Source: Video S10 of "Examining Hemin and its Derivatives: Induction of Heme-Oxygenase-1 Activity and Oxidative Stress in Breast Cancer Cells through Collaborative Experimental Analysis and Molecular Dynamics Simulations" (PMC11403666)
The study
The authors treat MDA-MB-231 human triple-negative breast cancer cells with hemin, a hemin-tyrosine conjugate or a hemin-styrene conjugate, and test migration, heme oxygenase-1, apoptosis markers, mitochondrial function and intracellular reactive oxygen species (ROS).

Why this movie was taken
It is one of a series of ROS recordings covering the compounds, their concentrations, and untreated labelled and unlabelled controls. Here cells were loaded with 25 µM DCF-DA for 45 min, washed, then given 2 µM hemin in medium without serum or phenol red. Green is DCF fluorescence, used as the readout of intracellular ROS; the grey image of the cells is probably phase contrast. Single panel, IncuCyte S3 live-cell imaging, one image per hour for 24 h; clock printed as days, hours, minutes. Scale bar 400 µm; field 0.75 x 0.75 mm.

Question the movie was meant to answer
Does the DCF signal in cells given 2 µM hemin change over 24 h, and if so, how and where?

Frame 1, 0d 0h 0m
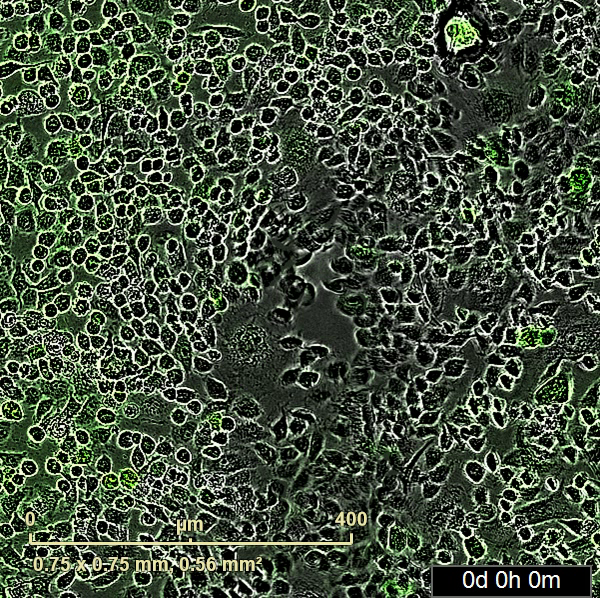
These MDA-MB-231 cells are motile, mesenchymal-like breast cancer cells whose mitochondria and oxidases make ROS that glutathione, catalase and peroxidases normally keep low. Hemin, an iron(III) porphyrin, can push this balance either way: its iron promotes peroxide-driven oxidation, while in other work heme relieves BACH1 repression and induces heme oxygenase-1, which breaks heme down to biliverdin, CO and iron. Esterases trap the loaded probe inside the cell as DCFH, and oxidants convert it to fluorescent DCF. Heme can itself catalyse that step, so DCF reports general oxidation rather than one ROS, and it integrates over time and can leak out.

At the start, the cells form a crowded, nearly continuous layer with a small bare area near the centre. Many are compact and rounded, perhaps from handling and serum withdrawal; others are spindle-shaped, and a few are very large, flat and granular, possibly polyploid. Most cells show little DCF, while scattered single cells and small groups are clearly brighter, so oxidation, probe loading or esterase activity already differs between cells. The diffuse signal on one side extends between cells, so it probably includes extracellular dye or uneven background. The brightest, dark-ringed body is probably a dead clump or debris and should not count as a ROS response.

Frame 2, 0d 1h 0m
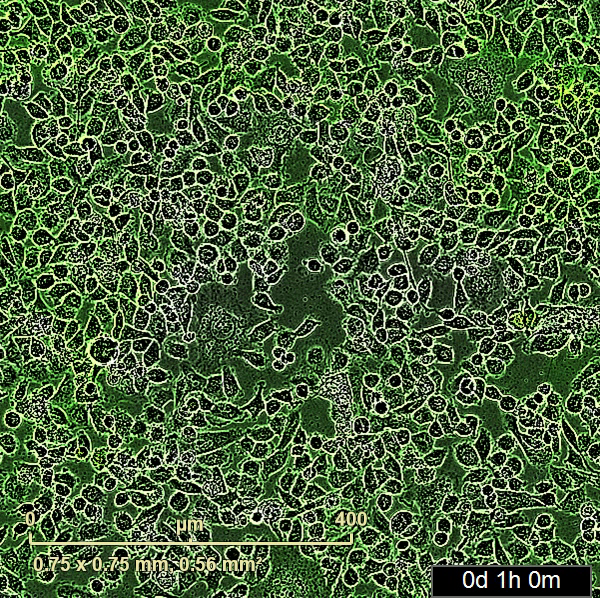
The DCF readout rises across the whole layer within the first hour, roughly doubling, but this step probably says little about hemin. Two sibling recordings, which file order suggests are the untreated controls, brighten by at least as much over the same hour. The first image is also partly out of focus here and badly so in those two. Warming, focus, background, ordinary probe oxidation or loading could all contribute, so the step cannot be read as a hemin-driven ROS burst. Cell-free gaps brighten with the cells, which also argues against a purely intracellular change. The scattered cells that stood out at the start become less distinct, and the strongest signal now lies over cells near one edge of the field.

Many cells around the central gap are angular or spindle-shaped with tapered protrusions, which suggests renewed adhesion and actin-driven spreading after the wash, although sharper focus exaggerates the change. The gap stays open, and many rounded cells remain.

The bright, dark-ringed body is gone, consistent with loose debris that drifted away.

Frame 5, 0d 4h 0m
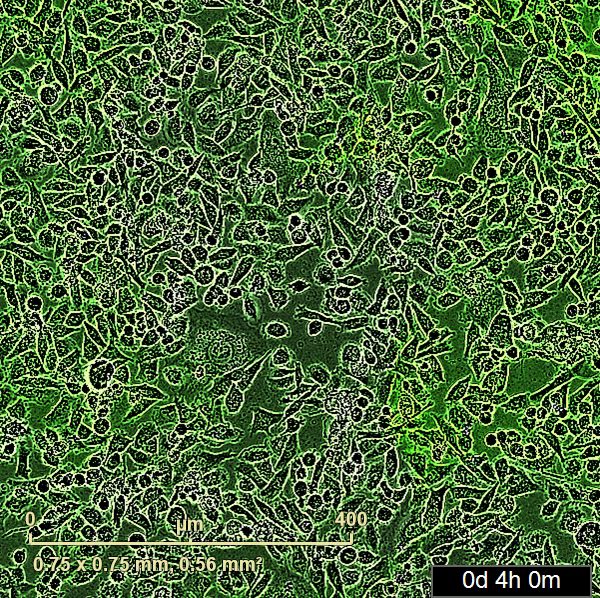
The cells keep spreading and moving while DCF climbs slowly across the layer and also concentrates in local patches. Many more cells are now elongated, with tapered protrusions. That supports real re-adhesion and actin-driven polarisation, so 2 µM hemin without serum has not blocked either. Individual cells have moved into the central gap, but it remains open, and the large flat granular cell beside it stays in place. Rounded cells persist elsewhere.

Between 1 and 4 h the average signal rises by about a quarter, and the dimmer regions rise too, whereas the two presumed untreated controls change much less. This slow gain fits gradual probe oxidation better than the first-hour step does, although hemin could oxidise the probe directly.

Below and to one side of the gap, a cluster of spread cells brightens strongly by 3 h and is still bright at 4 h, with a smaller group above it. These cells remain attached, so the signal need not mean death. They may have a higher oxidant load, weaker glutathione buffering, or more probe or heme. The glow extends into neighbouring bare areas, so thin cell margins or out-of-focus fluorescence may contribute. Cells around the gap stay dim.

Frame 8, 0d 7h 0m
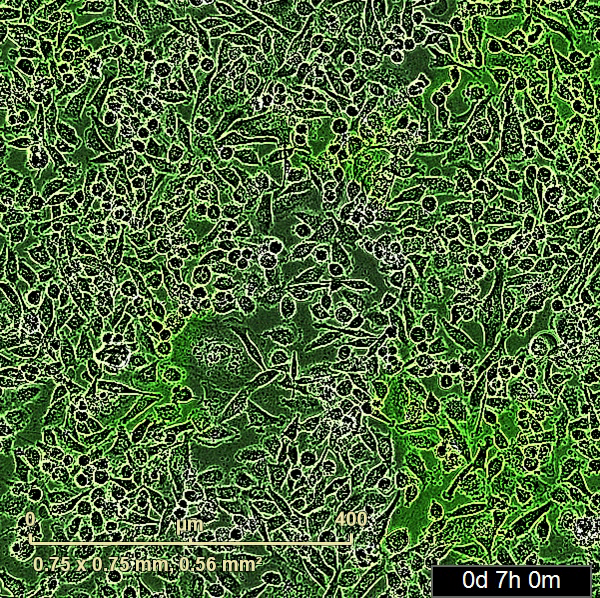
The cells keep migrating while oxidised DCF spreads into broader local domains, so 2 µM hemin has not visibly impaired motility by 7 h. Spindle-shaped cells extend long, thin processes into the central gap and partly fill it, although the large flat granular cell stays beside it.

The bright cluster below the gap widens away from it between 5 and 7 h into a domain up to about 200 µm across, with a sharp edge on one side, while the average over the whole layer barely changes from 4 h. Its smooth spaces glow along with its cells. Free dye in the medium would diffuse across such a distance within minutes, so leaked dye alone should not hold a bounded patch for hours. Very thin lamellae, flat cells lying under the others, or out-of-focus fluorescence are more plausible. Phase-dark cell bodies mask the overlaid signal, so cells and spaces cannot be ranked by brightness.

By 7 h a new patch has appeared beside the large flat cell, so the gap's surroundings are no longer uniformly dim. Most cells within these patches remain attached, with no general wave of rounding or detachment.

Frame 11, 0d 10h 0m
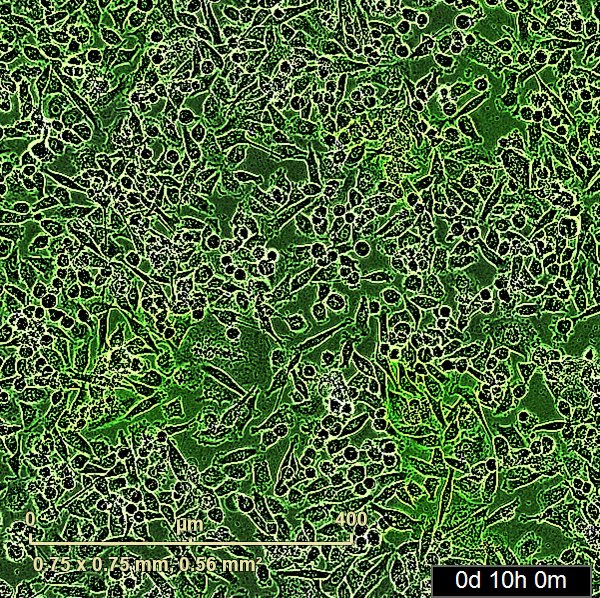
The cells keep rearranging while DCF begins to even out: the brightest domains narrow or shift, and the dim parts of the layer slowly gain signal. The layer's average rises by about 6% from 7 to 10 h, and the cells around the central gap brighten most clearly at the end of this interval, so local fading does not mean a general fall. Below the gap, the signal contracts to a narrower but still bright group of spread cells. The patch near the upper edge fades by 10 h. The patch beside the large flat cell instead extends into its neighbours by 8-9 h, then looks more diffuse.

Oxidised DCF does not readily return to its dark form, so local dimming need not mean that ROS fell. Efflux is a likely contributor, since hepatocytes retain DCF poorly (PMC8147027); cells moving or changing focus could also dim a patch.

A large cell beside the flat one, rounded and about 35-40 µm across since the first hour, has lost its round outline by 10 h, so it has flattened or moved. Spindle-shaped cells crossing the gap still change position, and small bare spaces open elsewhere without general detachment.

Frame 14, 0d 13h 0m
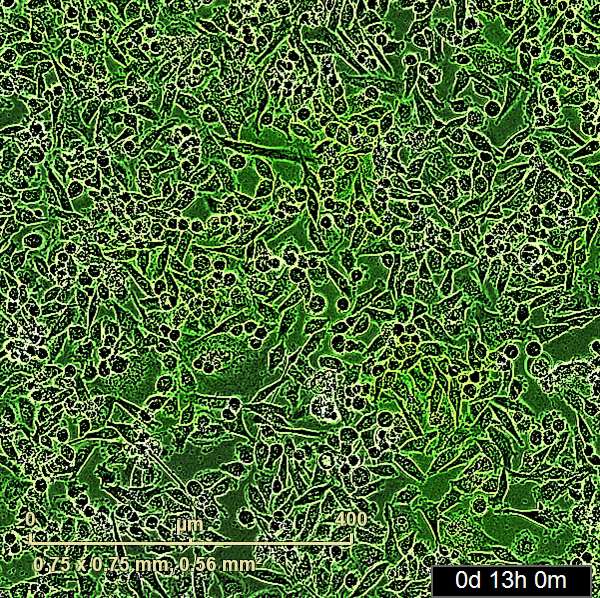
DCF now rises over most of the layer, including regions that had stayed dim, while the cells keep migrating. Between 10 and 13 h the average gains about 12%, and the cells and spaces around the central gap brighten clearly. The two presumed untreated controls gain little over these hours, so continued probe oxidation in the presence of hemin is a reasonable reading, whether by ROS or by heme itself.

Local patches come and go on top of this rise. The one beside the large flat cell is largely gone by 11 h. The cells near an upper corner, bright for much of the first day half, flare again at 12 h and partly subside by 13 h, when spindle and rounded cells above the gap brighten together with the spaces between them. Such hourly changes are unlikely to be separate ROS bursts, because oxidised DCF does not turn dark again when ROS fall; efflux, moving cells or out-of-focus fluorescence fit better. The group below the gap peaks at 12 h and is still bright at 13 h.

A large flat granular cell now lies where the large rounded one was, probably the same cell respread. Elongated cells still cross the gap, and nothing detaches broadly, which argues against acute toxicity.

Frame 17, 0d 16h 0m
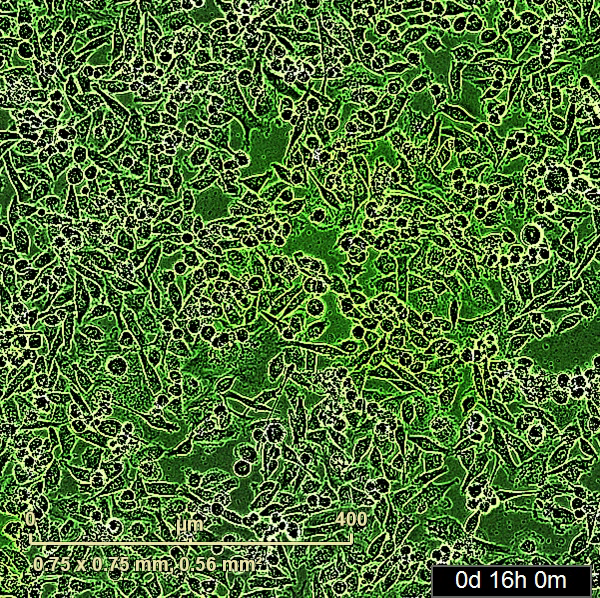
DCF keeps rising slowly across the layer, and its brightest region moves toward the central gap while the cells keep moving. By 16 h the average is about one and a half times the 1 h level and the highest so far. At 14 h no single group dominates: the cells below the gap share the signal with a band beside the large flat cells and with an upper corner. At 15 h a bright band joins these lower areas and reaches the gap, and by 16 h it is centred over the gap and the cells beyond it, while cells lower down are relatively dimmer. Labelled cells may have migrated, or cells near the gap may have oxidised more probe; hourly images cannot follow cells through this crowd, and bare spaces glow too.

Above the gap, a long spindle cell withdraws from its span between 15 and 16 h and leaves a wider bare space, while other cells crowd into the gap itself. To one side, a large granular cell draws in at 14 h and is fully rounded by 15-16 h; a smaller cell nearby has been round since about 9 h. Prolonged mitosis, loosened adhesion or injury could explain this, since no division or fragmentation is seen. Most other cells stay attached.

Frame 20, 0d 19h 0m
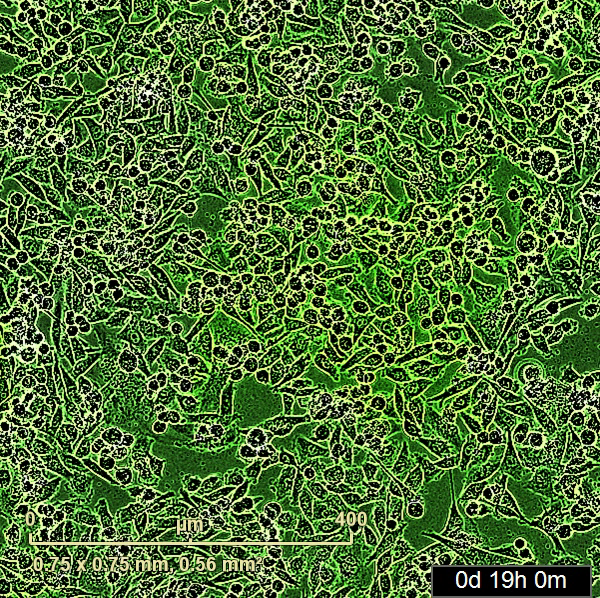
DCF reaches a plateau across the layer, as the cells close most of the central gap by migration. The average peaks near 17 h, at about one and a half times the 1 h level, and then holds. Even the dimmest regions, averaged over several cells, now exceed a typical region at 1 h, so this is a field-wide gain and not only a set of patches. The presumed untreated controls stay nearly flat, which makes a link to hemin likely, though direct heme-catalysed oxidation of the probe would look the same.

Within the plateau the bright domain extends up past the gap at 17 h, is stronger lower down at 18 h, and spreads back across the closed gap by 19 h.

Spindle and compact cells fill the two bare pockets in the gap, yet spaces widen lower down and on the far side of the domain. Compact, phase-dark cells, often touching in pairs or clusters, have become much more common than in the first hours, as they have in the presumed controls. Division or looser adhesion in serum-free culture could explain this without hemin.

The large rounded granular cell is still round and undivided. Ordinary mitosis is now less likely, but arrest, injury or reversible loss of adhesion remain possible, since another large cell probably respread after hours of rounding.

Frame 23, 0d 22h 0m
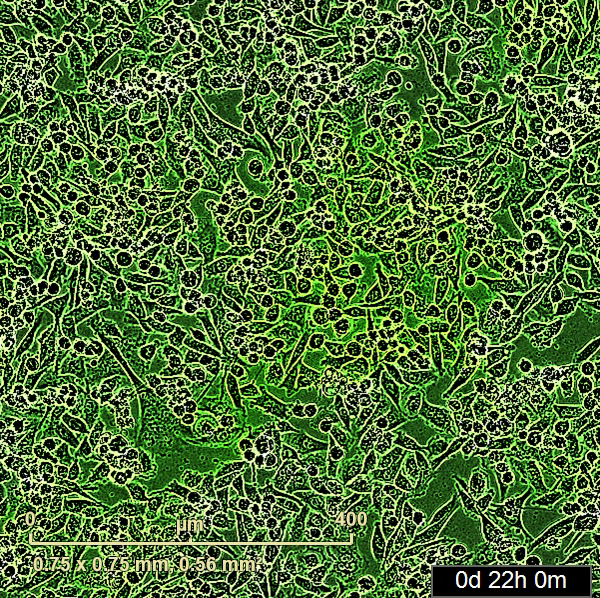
DCF stays on its plateau while its distribution shifts, so probe oxidation and dye loss have come roughly into balance, or little unoxidised probe is left. From 19 to 22 h the layer's average changes by only about 2%, even though the pattern looks different each hour. The bright domain is more dispersed at 20 h and most even at 21 h, then gathers by 22 h into a band running from the cells around the closed gap toward the large flat cells. The cells and bare spaces in that band brighten together while other regions dim slightly, so this is redistribution and not renewed oxidation of the whole layer. Labelled cells moving together, or out-of-focus fluorescence, could produce it. Its repeated return to the same side suggests a persistent local bias, perhaps in illumination or in the cells there.

Spindle and compact cells narrow a bare pocket lower in the layer, while small spaces open near the centre, so migration redistributes cells instead of sealing the monolayer. No general detachment is seen. The large granular cell is still round and undivided, with no visible fragmentation, which argues against completed apoptosis but does not separate arrest from injury or loose adhesion.

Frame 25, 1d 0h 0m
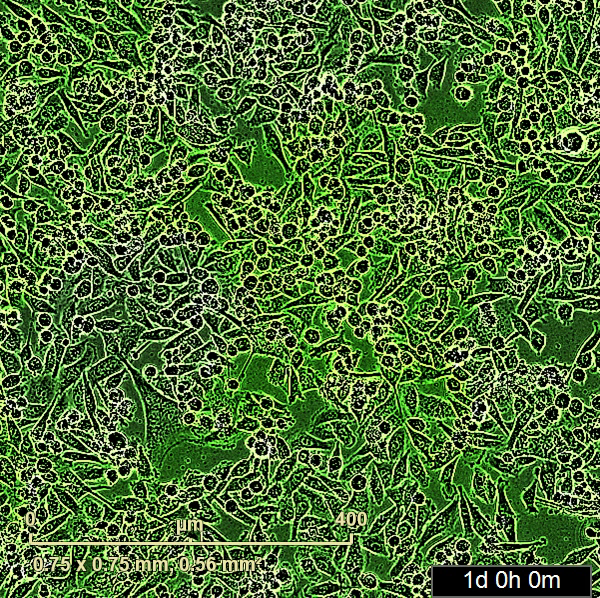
The cells end the day attached and motile, with DCF still near its plateau: the layer's average at 24 h is only about 5% below its 17 h peak and about one and a half times the 1 h level. The oxidised probe has therefore accumulated over most of the day and been largely held, while the presumed untreated controls end close to where they were at 1 h. That pattern supports a hemin-linked oxidation of the probe, but it cannot tell ROS from direct heme catalysis or prove where the dye lies.

The distribution does not flatten. Between 22 and 24 h the bright domain becomes a branching pattern centred below the old gap, and a region beside it, around the large flat cells, dims in cells and spaces alike, so local contrast is stronger than at 21 h. Dye loss, cell movement or uneven background could cause that dimming; it need not mean that ROS fell there.

Spindle cells fill much of a bare pocket low in the layer as others widen higher up, so migration continues to redistribute cells.

The large rounded granular cell now has a smoother outline and a brighter halo, probably from retracting further off the substrate. It is still undivided; injury is possible, but death is not shown. Sublethal stress in the other cells cannot be excluded.

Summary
MDA-MB-231 cells balance ROS production against glutathione and peroxidases. Hemin may add iron-driven oxidation or, in other work, induce protective heme oxygenase-1. DCF records accumulated probe oxidation, but heme can catalyse that reaction directly and the dye can leak.

At 0 h the cells were crowded and many were compact, with DCF bright in only scattered cells and the image partly out of focus. By 1 h they were spreading and the signal had roughly doubled, a step shared by the presumed untreated controls. DCF then climbed slowly: local bright groups stood out at 3-10 h, the dim regions caught up by 13 h, and the whole layer reached a plateau at 16-17 h, about one and a half times the 1 h level. It held to 24 h, while the brightest region moved from below the central gap to the gap itself and kept changing shape.

Meanwhile, migrating cells largely filled the original gap by 19 h as other spaces opened. Most cells stayed attached, so 2 µM hemin caused no general detachment or visible arrest of motility, although sublethal stress remains possible.

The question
Largely yes for DCF, only partly for ROS. The signal makes a quick step between 0 and 1 h, then rises gradually over most of the field to a plateau at 16-17 h that is sustained to 24 h. The quick step is not specific to hemin. The slow rise probably is linked to treatment: two sibling recordings that file order suggests are the untreated controls stay nearly flat after 1 h, while the presumed 4 and 8 µM hemin recordings also rise. Those identities, apart from the dose order, are not printed in the frames.

Where ROS changed is much less certain. The 4 h and 13 h frames show bright groups of spread cells, and 19 h shows the domain across the former gap, but bare spaces brighten too and phase-dark cell bodies mask the overlay. Background and direct heme-catalysed oxidation remain possible. Raw fluorescence, background-corrected per cell, and hemin with probe but no cells would settle this.

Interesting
First, the slow rise takes most of a day here but is nearer its plateau by 7-8 h in the recordings presumed to carry 4 and 8 µM hemin. Heme uptake or its catalytic activity may set the pace. Confidence is high in the timing in this movie, moderate in the dose comparison because of the inferred labels, low in the mechanism. Test it with known doses, a catalase or thiol antioxidant, and a cell-free probe control.

Second, very large, flat, granular cells persist among the smaller ones, and one large cell stayed round for at least 8 h before a flat cell appeared in its place. They could be polyploid or senescent cells already present before treatment, and their rounding may be reversible. Confidence is high in the size difference, moderate in the respreading, low in the identity. Measure DNA content, count nuclei and stain for senescence-associated β-galactosidase.

Third, compact rounded cells roughly double between the first hours and 19-24 h, alongside motile spindle cells, and they increase similarly in the presumed controls. Crowding, serum deprivation or division is therefore more likely than a hemin effect. Confidence is moderate in the increase, low in the cause. Track nuclei, with phospho-histone H3, caspase and focal-adhesion markers, with and without hemin and serum.

